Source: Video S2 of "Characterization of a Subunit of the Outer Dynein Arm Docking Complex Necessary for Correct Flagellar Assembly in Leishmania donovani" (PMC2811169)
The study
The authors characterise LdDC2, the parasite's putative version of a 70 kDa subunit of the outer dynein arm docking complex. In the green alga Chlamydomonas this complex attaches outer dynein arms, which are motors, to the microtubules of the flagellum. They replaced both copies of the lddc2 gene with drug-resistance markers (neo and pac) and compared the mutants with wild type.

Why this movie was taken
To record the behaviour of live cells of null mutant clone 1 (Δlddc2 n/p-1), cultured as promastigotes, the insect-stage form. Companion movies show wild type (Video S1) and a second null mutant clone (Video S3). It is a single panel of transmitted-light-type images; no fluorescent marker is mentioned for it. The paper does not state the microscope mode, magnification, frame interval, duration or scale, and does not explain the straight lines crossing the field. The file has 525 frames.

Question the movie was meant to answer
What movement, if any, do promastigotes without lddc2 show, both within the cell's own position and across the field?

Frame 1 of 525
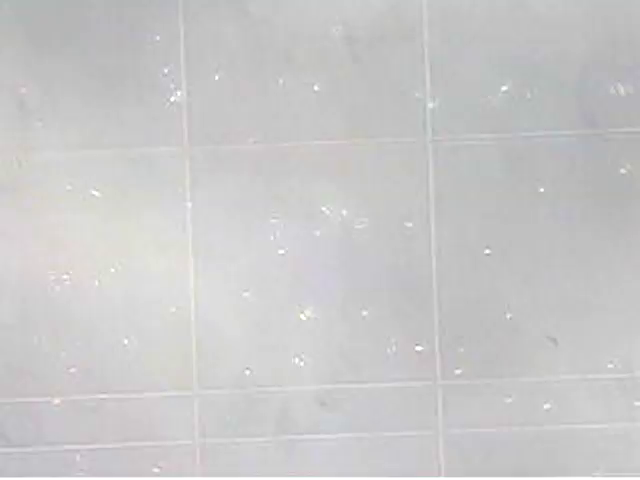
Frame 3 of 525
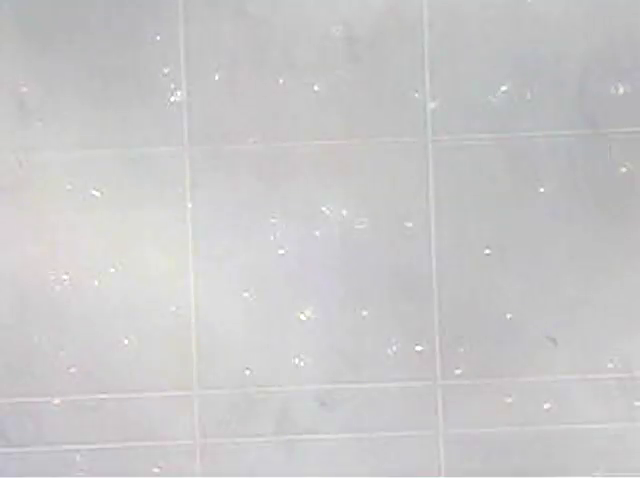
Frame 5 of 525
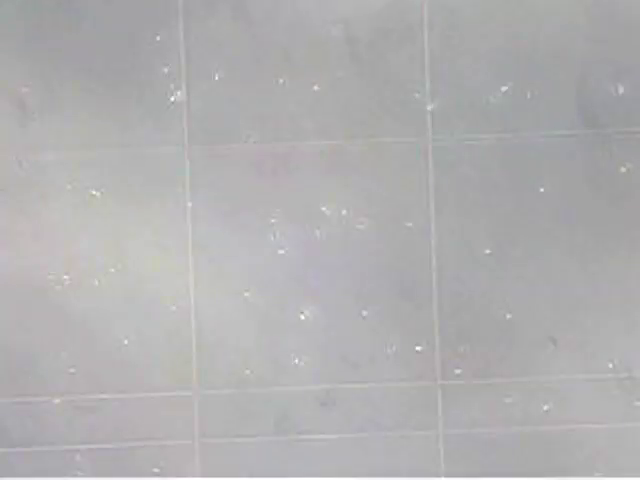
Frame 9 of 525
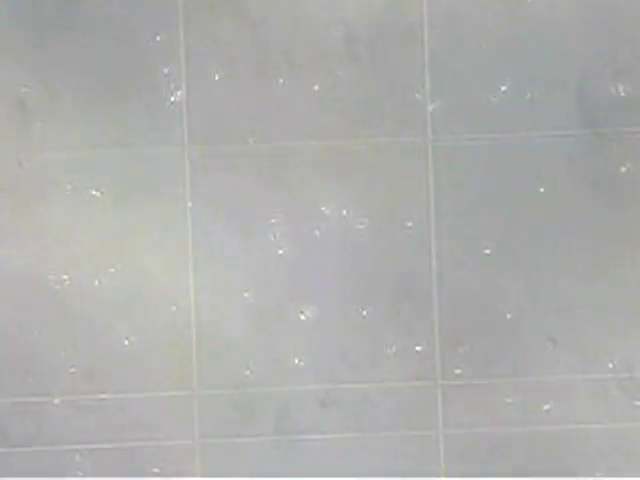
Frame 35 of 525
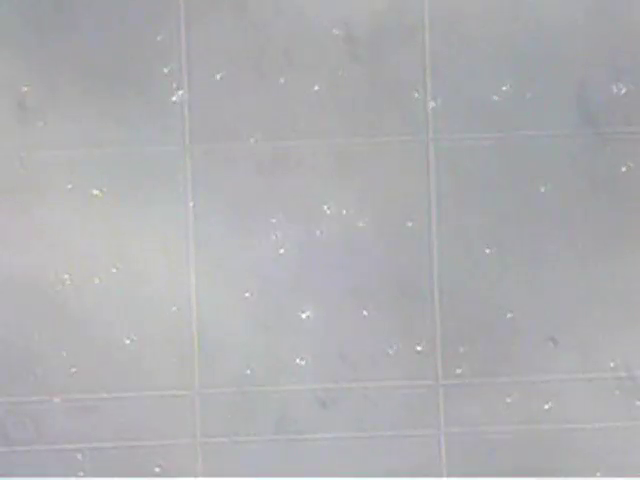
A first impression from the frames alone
One mutant cell creeps slowly in nearly one direction past its stationary neighbours. Seen: at frame 1 this cell lies clearly below its two partners, so the row slopes. By about frames 315-360 it is nearly level with them, and by frames 450-495 it is level or slightly above. The change looks gradual and mostly one-way across the sampled frames. Its partners, the adjacent cluster, the cells nearer the lower horizontal line and the rulings keep their places. I estimate a path of roughly one-sixteenth of the spacing between the long lines, which is about a body length. This corrects note 15, which said cells in this compartment keep their places, and differs from the out-and-back shifts described elsewhere. Focus changes blur cells but should not move one steadily past its neighbours. Inference: if playback is near real time and the rulings are standard, the speed is below about 1 µm per second, far slower than the wild-type runs described in the summary, yet larger than expected from Brownian wandering of such a body. Residual weak flagellar thrust, slow surface movement, relaxation of a flagellar tether, or flow at a different depth could each cause it. If the cell drives itself, the mutant would have very slow propulsion and not none.

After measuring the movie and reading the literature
One "stationary" mutant parasite slowly changes place
In a film of Leishmania cells lacking a flagellar motor-docking protein, described as only wiggling in place, 1 of 52 tracked bodies creeps about 15 pixels past neighbours that stay put, but the film cannot show whether its own flagellum drives it.

What decides whether this cell drives itself is missing: there are no fixed cells, no beads, no rescue movie, and no resolved flagellum. The movement is seen; its cause is untested.

The first reader is right about the pixels. Of 52 bright bodies counted off the rulings, only this one has a net displacement of 10 px or more, and the median is 1 px. It goes 14.6 px upward and about 1 px sideways, while nineteen control cells, including its own partner, move 0.06-1.6 px. Raw close-ups show no jump. The motion is mostly one-way, but not steady: it slips back near frames 115-135 and pauses near 345-400. A random walk built from its own steps has a net SD of only 2.4 px; the cell was chosen by eye, so the p value flatters it. One other body, beside a ruling, moves 9.5 px by one tracker and out and back by another, and stays unresolved.

If the grid spacing of 244 px is 250 µm and playback is 25 frames per second, both inferred, the cell covers about 15 µm at 0.7 µm/s. I put weak residual flagellar activity just under one half. A tether swing could span the path, since clone 1 flagella are often 7-10 µm long (Fig. 7A), and the narrow sideways spread fits that too. Field-wide flow is unlikely, since seven of seven defocused bodies stay within about 1 px, but stuck neighbours cannot report local flow.

The second mutant movie gives one probable cell that shifts about 75 px in 360 frames while changing shape. Two other slow bodies there share its rightward component, which speaks for drift, and my automatic count in that movie is unreliable because two methods disagree. I count it as partial support only. Wild type offers no slow-drift control.

The source paper says mutants wiggle in place and are "unable to translocate for any distance", citing these videos. Figures 5 to 8, which I viewed, show no motility data. Taken literally, the sentence misses one body here. As biology it is expected: Leishmania mexicana cells lacking dDC2 are slow, uncoordinated swimmers, with slower remaining beats. Equating LdDC2 with dDC2 is my inference.

The result is a small, real exception of a known kind. Fixed mutants and beads at matched depth, with high-speed imaging of the creeping cell's flagellum, would settle it.

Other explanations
Tether swing or relaxation (about 25%). For: straight path, little sideways wandering; clone 1 flagella are often 7-10 µm (Fig. 7A), so a swing could span 15 µm. Against: no arc; path exceeds one typical flagellar length.
Local flow or passive drift of an unattached body (about 25%). For: stuck neighbours cannot report flow; in Video S3 the main mover and two other slow bodies share a rightward component, which weakens that movie as support. Against: defocused bodies in the main movie are still and no other counted body there moves upward by a similar amount.
Brownian wandering (about 4%). For: step scatter is real, with an equivalent D of about 0.4 px²/s at 25 frames/s including tracking noise. Against: net is about 6 SD of the cell's own walk.
Focus, codec or registration artefact (about 1%). Against: partner and 19 controls are fixed, and the path is continuous in raw frames.

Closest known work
Nearest: PMC6615630 (opened, passages read). L. mexicana ΔdDC2 makes ciliary but no flagellar beats and clusters with slow uncoordinated swimmers; fixed cells are the immotile control. Same: loss of a docking-complex DC2 leaves residual movement. Differs: species, population speeds. Left as new: only that one L. donovani null cell, in a strain reported not to translocate, changes place.
PMC11971395 (opened, passages): dDC1/dDC2 deletion lowers speed; remaining tip-to-base beats are much slower.
PMC7617938 (opened, passages): ΔdDC1, ΔdDC2 and ΔdDC4 have reduced swim speed.
PMC12233823 (opened, passages): includes ΔdDC2 in a pathogenicity panel; the passages returned gave no motility track.
PMC2811169 (source, passages): reports no translocation.
PMC5349678 (not opened; abstract): Chlamydomonas oda3 swims slowly and jerkily.
PMC6077732 (Edwards 2018): could not be opened.
That LdDC2 corresponds to dDC2 is inferred and untested.

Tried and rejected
First peak linking gave many false movers sliding along rulings. Most later 7-9 px candidates in the main movie were out-and-back shifts or line-associated peaks; the one at (95,416) stays unresolved between trackers. A faint body at lower left seemed to move in thumbnails, but close views show faint bodies fading in and out. The Video S3 automatic count is unreliable because two methods disagree on a ring-like body. Video S3 after about frame 380 shows other fields and was not used. Wild-type tracks join different swimmers and give no slow-drift control. Searches found no report of surface creeping in immotile Leishmania.

